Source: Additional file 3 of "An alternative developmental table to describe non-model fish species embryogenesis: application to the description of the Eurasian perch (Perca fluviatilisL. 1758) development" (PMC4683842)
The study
The authors follow embryos of the Eurasian perch, a freshwater fish, incubated at 13 °C from fertilization to first feeding, using live microscopy and histology to build a table of stages.

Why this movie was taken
It is part of the basic description of the circulatory system. It shows one untreated living embryo in transmitted light, a single view with no fluorescent marker or stain. The yolk, with its round lipid droplet, is in the centre and a dark eye is at upper right; black branched cells on the yolk are melanophores. The exact age is not given; the text mentions the movie when describing 7-10 days post-fertilization. It plays in real time at 15 images per second (377 frames, about 25 s). No scale bar or clock is visible in the frames supplied.

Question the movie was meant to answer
Is anything moving on or around the yolk, and if so where, along what paths and in what manner?

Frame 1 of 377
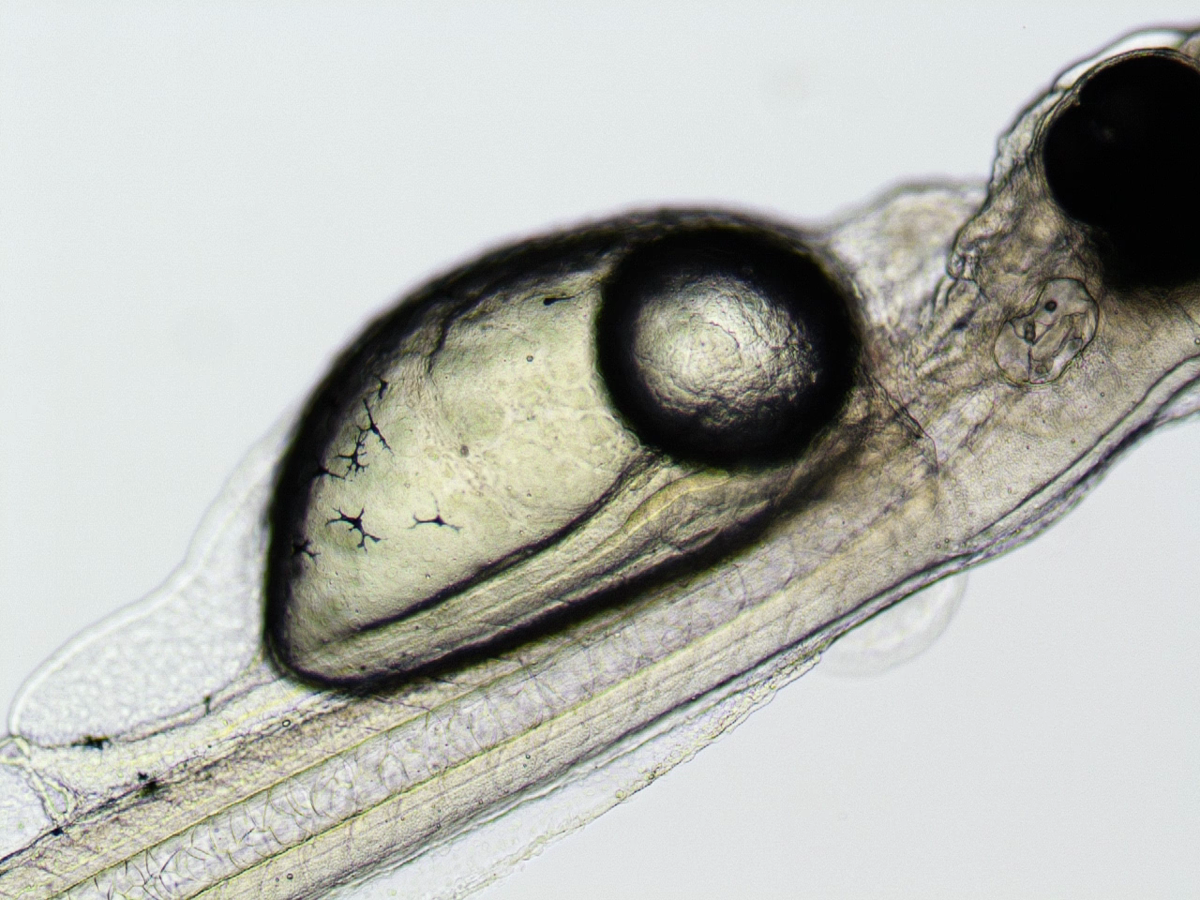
This perch embryo is living on its yolk while its circulation takes over the distribution of that food. The yolk syncytial layer digests the store and releases nutrients. In teleosts generally, blood from the trunk and gut spreads through vitelline vessels over the yolk, picks up nutrients, exchanges gas through the thin skin, and drains to the heart's inflow, which lies between yolk and head. The movie asks whether blood cells travel here, by which routes, and whether they flow steadily or in pulses with the heartbeat.

The embryo is seen from the side, belly uppermost, and is well advanced: the eye is heavily pigmented, the ear capsule behind it holds two otoliths, the notochord has vacuolated cells, and the gut runs as a tube between yolk and trunk toward the anus. The yolk is still large, with one lipid droplet at its head end, so feeding has probably not begun. Melanophores with extended branches have settled mainly on its rear half. Faint lines and a pale mesh cross the yolk between them and the droplet, and are possible vitelline channels, though folds in the yolk's covering could look similar. Unstained blood cells are hard to distinguish when still, so one frame cannot show flow or a heartbeat.

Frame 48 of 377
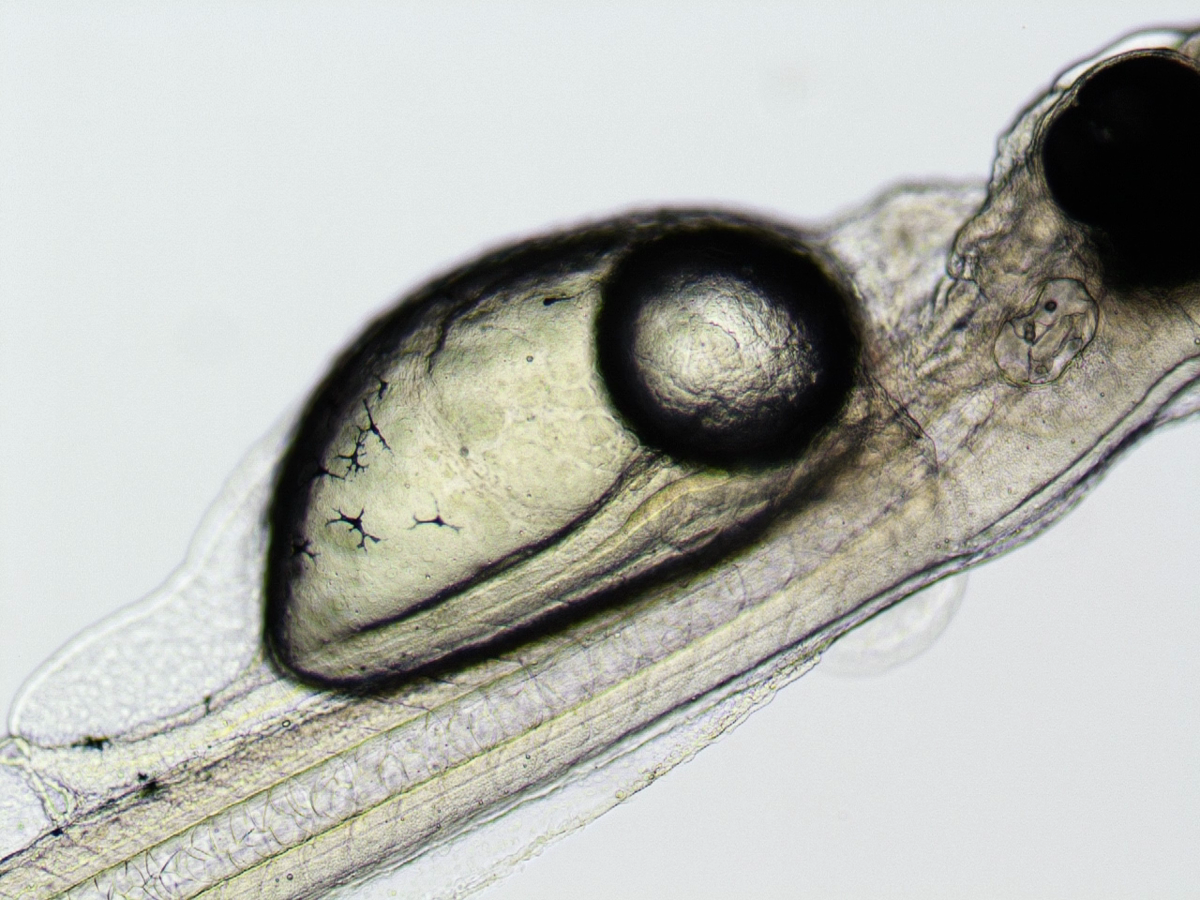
The heart beats about three times in these three seconds, and blood moves over the yolk all the while. Between droplet and jaw, the heart changes shape about once a second inside a pericardial outline that hardly moves. This is the pump that keeps yolk and tissues supplied.

On the yolk, a broad, granular vitelline channel lies between the droplet and the melanophores, and its grain is a stream of blood cells. They come from the gut side, near the border of the droplet, sweep back across the flank and then turn toward the belly edge of the yolk. Near the gut they cover about a sixth of a droplet diameter per second, in mid-course a tenth, and near the belly edge less. Slowing of this kind is expected where a channel broadens, and it leaves more time for exchange with the yolk.

The trunk does not twitch, and the melanophores keep their branches; they move pigment or crawl over minutes or longer. Body movement is therefore not driving the blood.

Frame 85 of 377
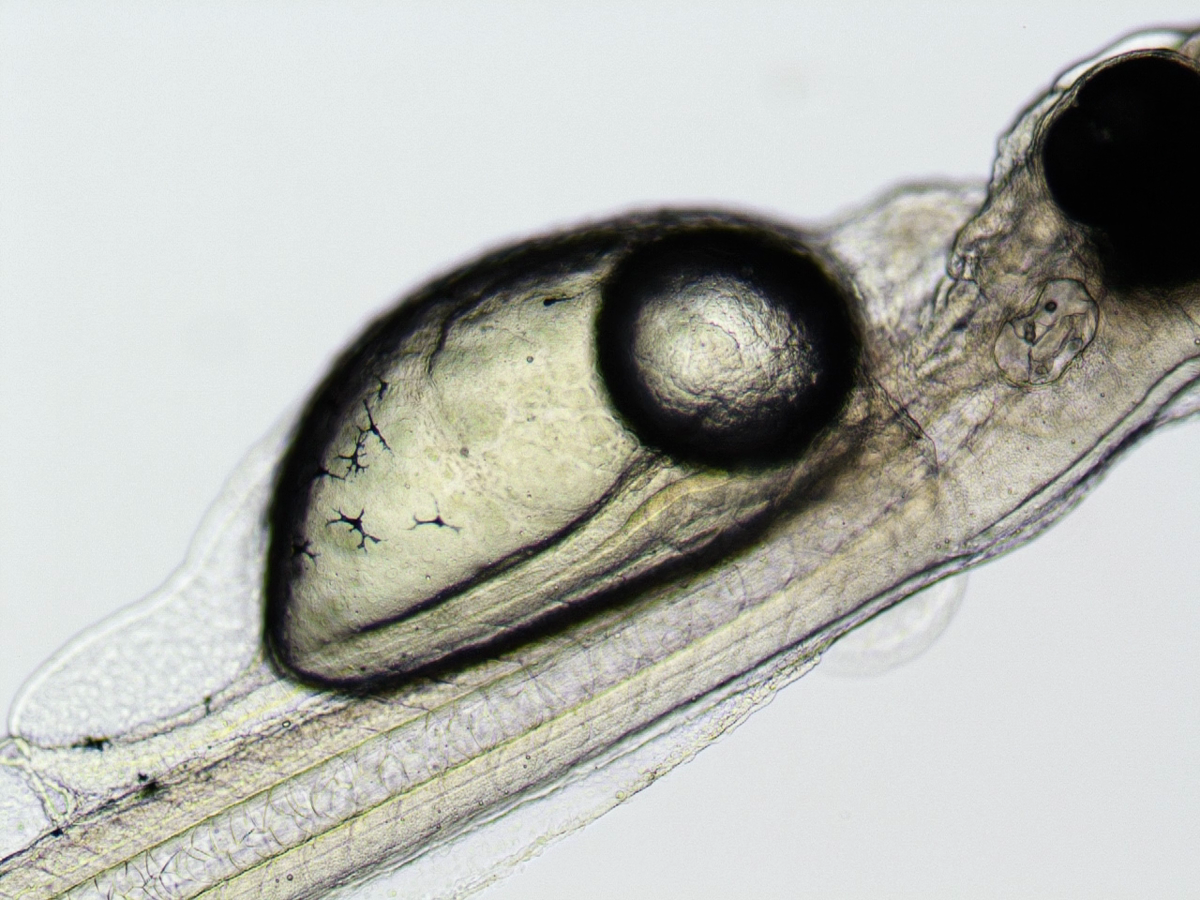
Blood also threads the pale mesh beside the droplet, so the mesh is a network of finer vitelline vessels. Cells enter it from the droplet's border and reach a fork on the yolk. One branch carries them toward the belly edge, while the other delivers them into the broad channel. Cells move much more slowly here, about a thirtieth to a twentieth of a droplet diameter per second, and can be followed singly. Slow passage through narrow vessels gives each cell longer beside the yolk, which probably favours nutrient uptake and gas exchange.

The heart completes between two and three more beats in these two and a half seconds. The broad channel keeps its direction, from gut side to belly edge.

The coarse creases seen through the droplet keep their pattern and are probably fixed relief in its covering. Fine lines of moving cells run among them, so vessels probably cross the droplet too. Trunk and gut stay still, and the heart remains the only visible driver of transport.

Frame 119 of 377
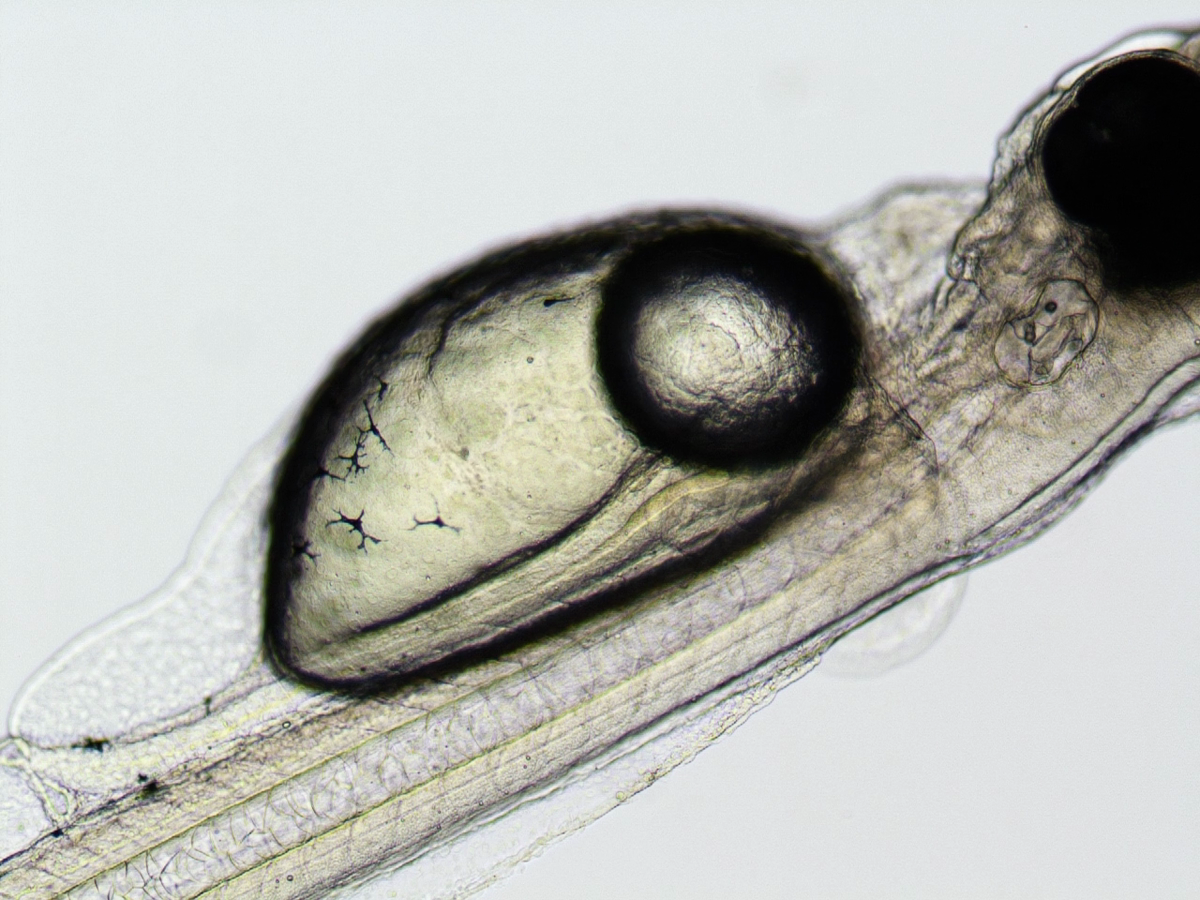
The trunk now shows the two sides of the circulation next to each other. In the channel beside the notochord, the dorsal aorta, cells surge toward the tail once per heartbeat, then slow and nearly stop before the next surge. In the channel nearer the gut, probably the posterior cardinal vein, cells return toward the head at a steady pace. The heart's pulse thus reaches the trunk artery directly, while resistance and compliance in the small vessels probably smooth it before blood reaches the vein. A little over two beats pass in these 2.3 seconds.

On the yolk, the broad channel and the mesh keep flowing at much the same speed through each beat, as expected of venous vessels lying beyond that smoothing. Toward the end of the interval, a dark, elongated cell or clump enters a narrow side channel along the inner margin of the broad one, and starts toward the belly edge.

Melanophores, otoliths and droplet keep their places, so none of this is body motion.

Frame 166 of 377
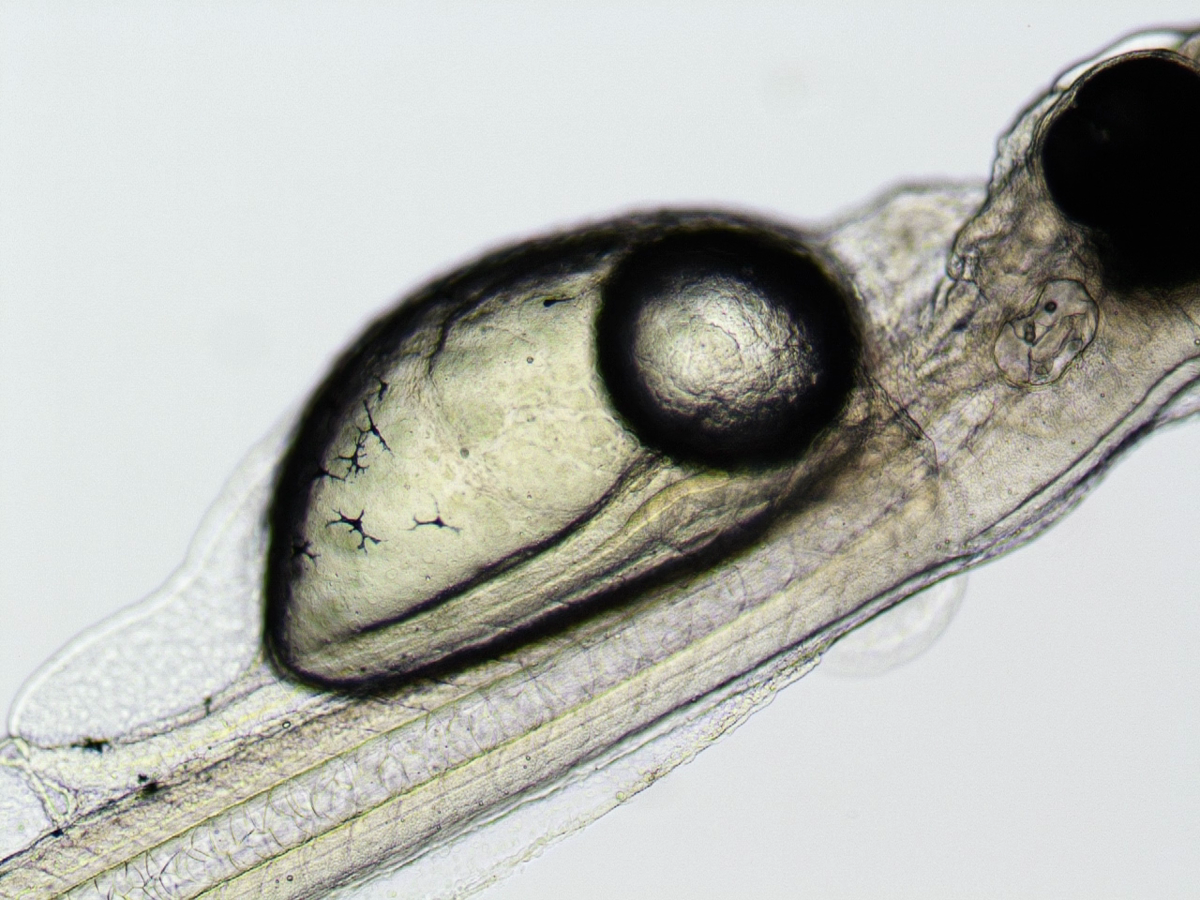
A dark, elongated blood cell or clump glides along the narrow side channel during these three seconds, always toward the belly edge. It covers about a twentieth of a droplet diameter per second, while cells in the middle of the broad channel travel about twice as fast. Vessels of different width and resistance therefore run side by side over the yolk. The cell narrows along its path, as a flexible blood cell would in a tight vessel.

The heart beats a little over three times. Its belly-side dome and the deeper part toward the gut darken and brighten out of step, as chambers filling and emptying in turn would. Overlap between them makes it unsafe to say which is atrium and which ventricle.

Two small dark specks beside the broad channel stay put while cells slide past them, so they are fixed surface cells or inclusions. The trunk does not contract, and the aorta continues to surge tailward with each beat.

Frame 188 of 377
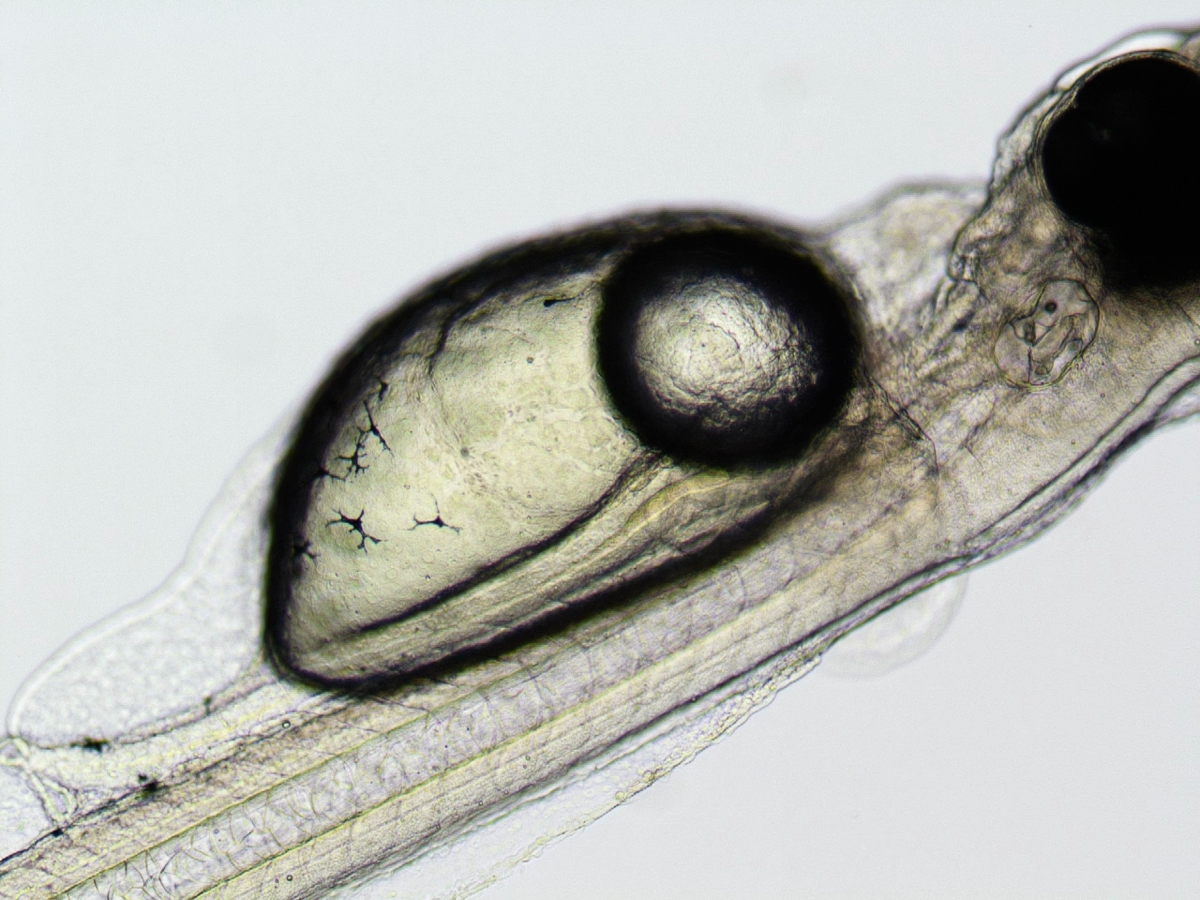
Blood runs headward along the gut while the gut wall itself keeps still. The vessel follows the gut tube from near the anus and bends up toward the folded tissue beneath the droplet, where the liver probably lies. It is probably the subintestinal vein. Its cells move at about a quarter of a droplet diameter per second, faster than those over the yolk. Since no peristaltic wave passes, the gut is not squeezing this blood along.

The broad yolk channel begins near the same corner, so gut blood may pass through the liver and out over the yolk. Salmonids have a vessel of this name, the hepatic vitelline vein (PMC4947332). The link itself is hidden here by overlapping tissue.

The heart beats once or twice in 1.5 seconds. On the yolk, the dark cell in the side channel reaches its far end and joins the stream heading for the belly edge.

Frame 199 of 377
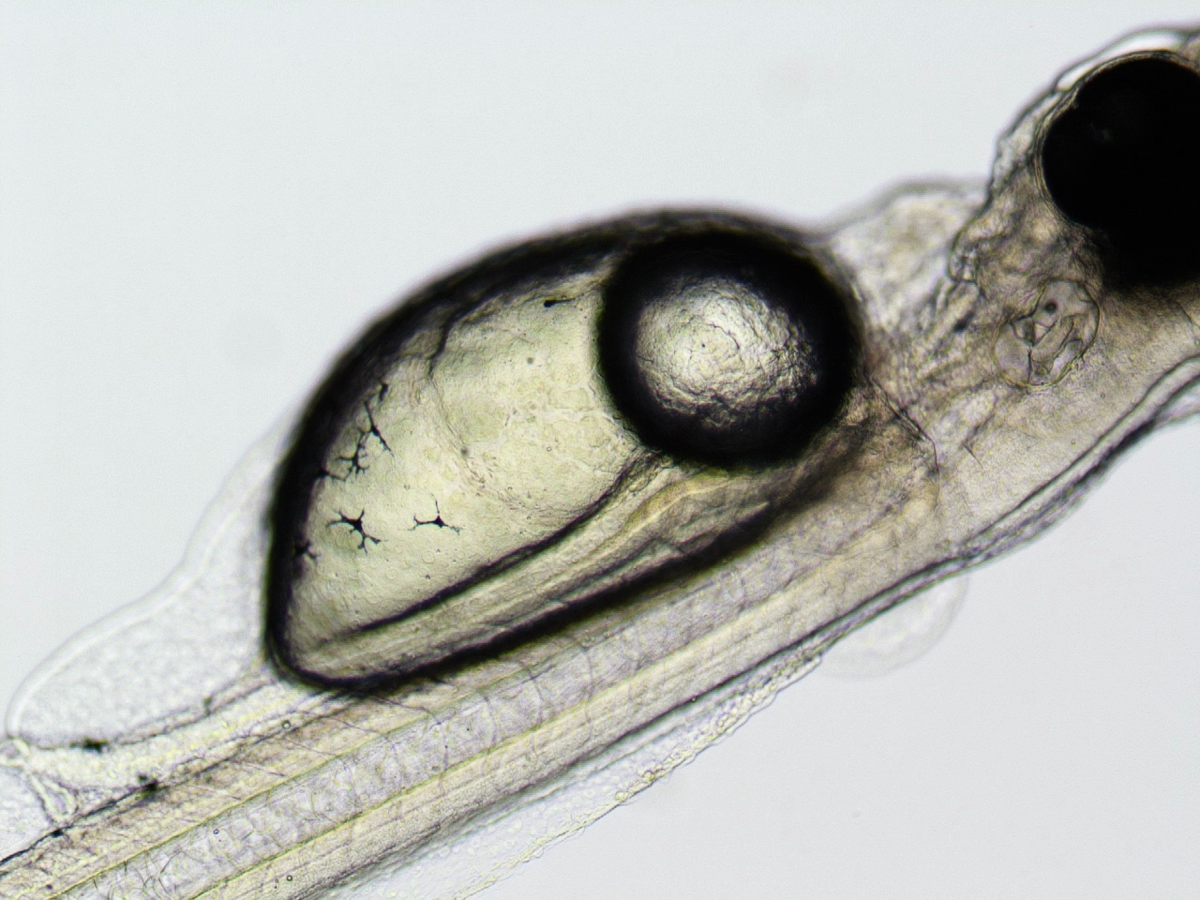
Most of one heartbeat passes in these 0.7 seconds, and cells continue across the yolk from gut side to belly edge. So short a view shows one phase of the cycle rather than a rhythm, but the flow on the yolk does not pause.

The plane of focus has moved up to the yolk's surface: melanophores, the dot over the droplet and the broad channel become crisper, while ear and trunk soften. The stronger grain in the channel therefore shows its cells more clearly, and is not evidence that more cells have arrived.

At this focus, elongated dark cells can be seen one behind another in the narrow side channel and scattered through the broad one, aligned with its course. The specks on the yolk and the dot over the droplet stay where they were, so they are fixed features. The embryo is otherwise still, and its aorta, though less distinct, still carries cells toward the tail.

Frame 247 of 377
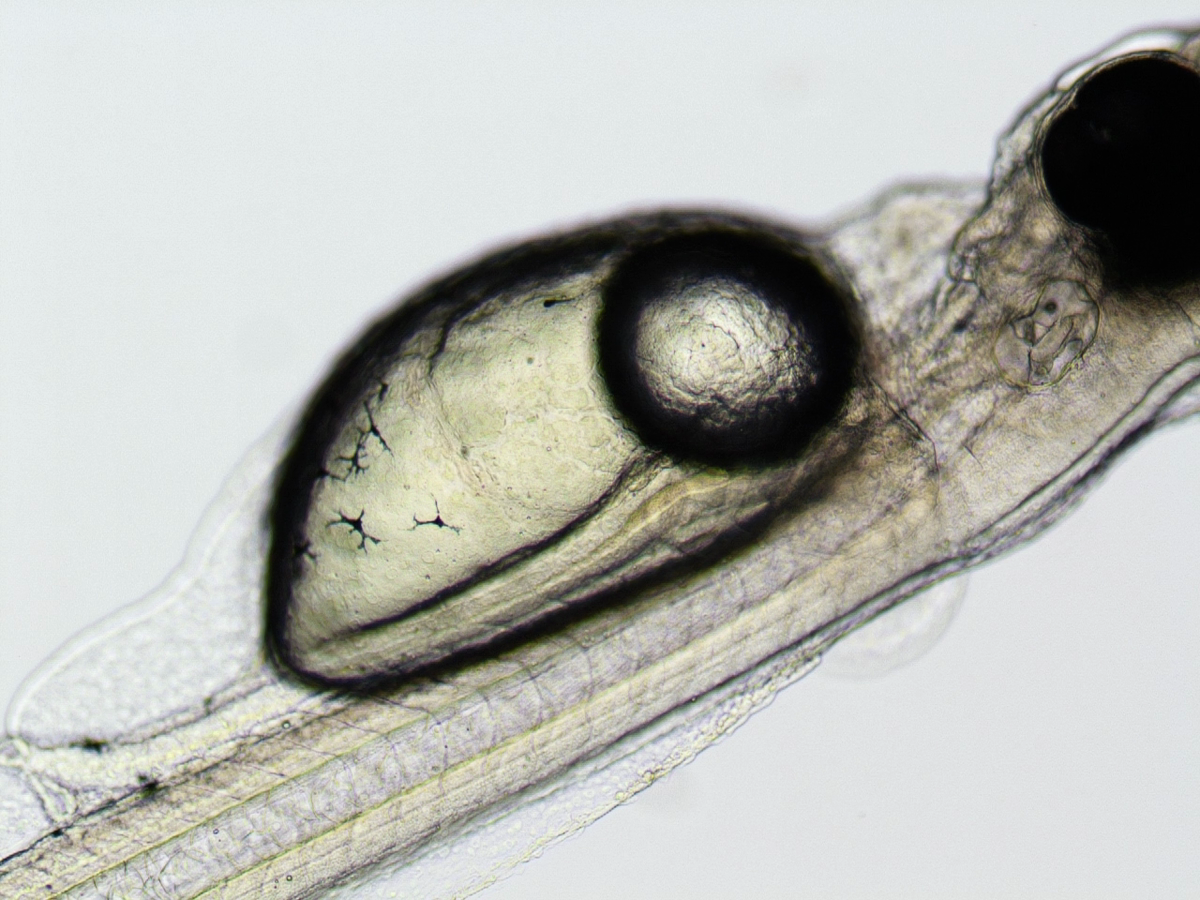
Blood crosses the lipid droplet as well as the yolk. Fine vessels among the creases carry cells away from the gut side, while at the droplet's rear margin a wider vessel leads cells around its belly side toward the head. That course points to the heart region, so it is probably one of the routes by which yolk blood returns to the heart, though its last stretch is hidden by the dark rim of the droplet. The coarse creases themselves stay fixed, so relief and vessels lie in the same covering.

The heart beats between three and four times in these 3.2 seconds, still about once a second. A clear rounded lobe projecting past the back behind the ear, probably a pectoral fin, does not beat. In many fish larvae, fin strokes stir water over the skin and so aid gas exchange. Here oxygen probably enters by diffusion through the thin skin, and the circulation spreads it inside.

Trunk and gut wall do not contract.

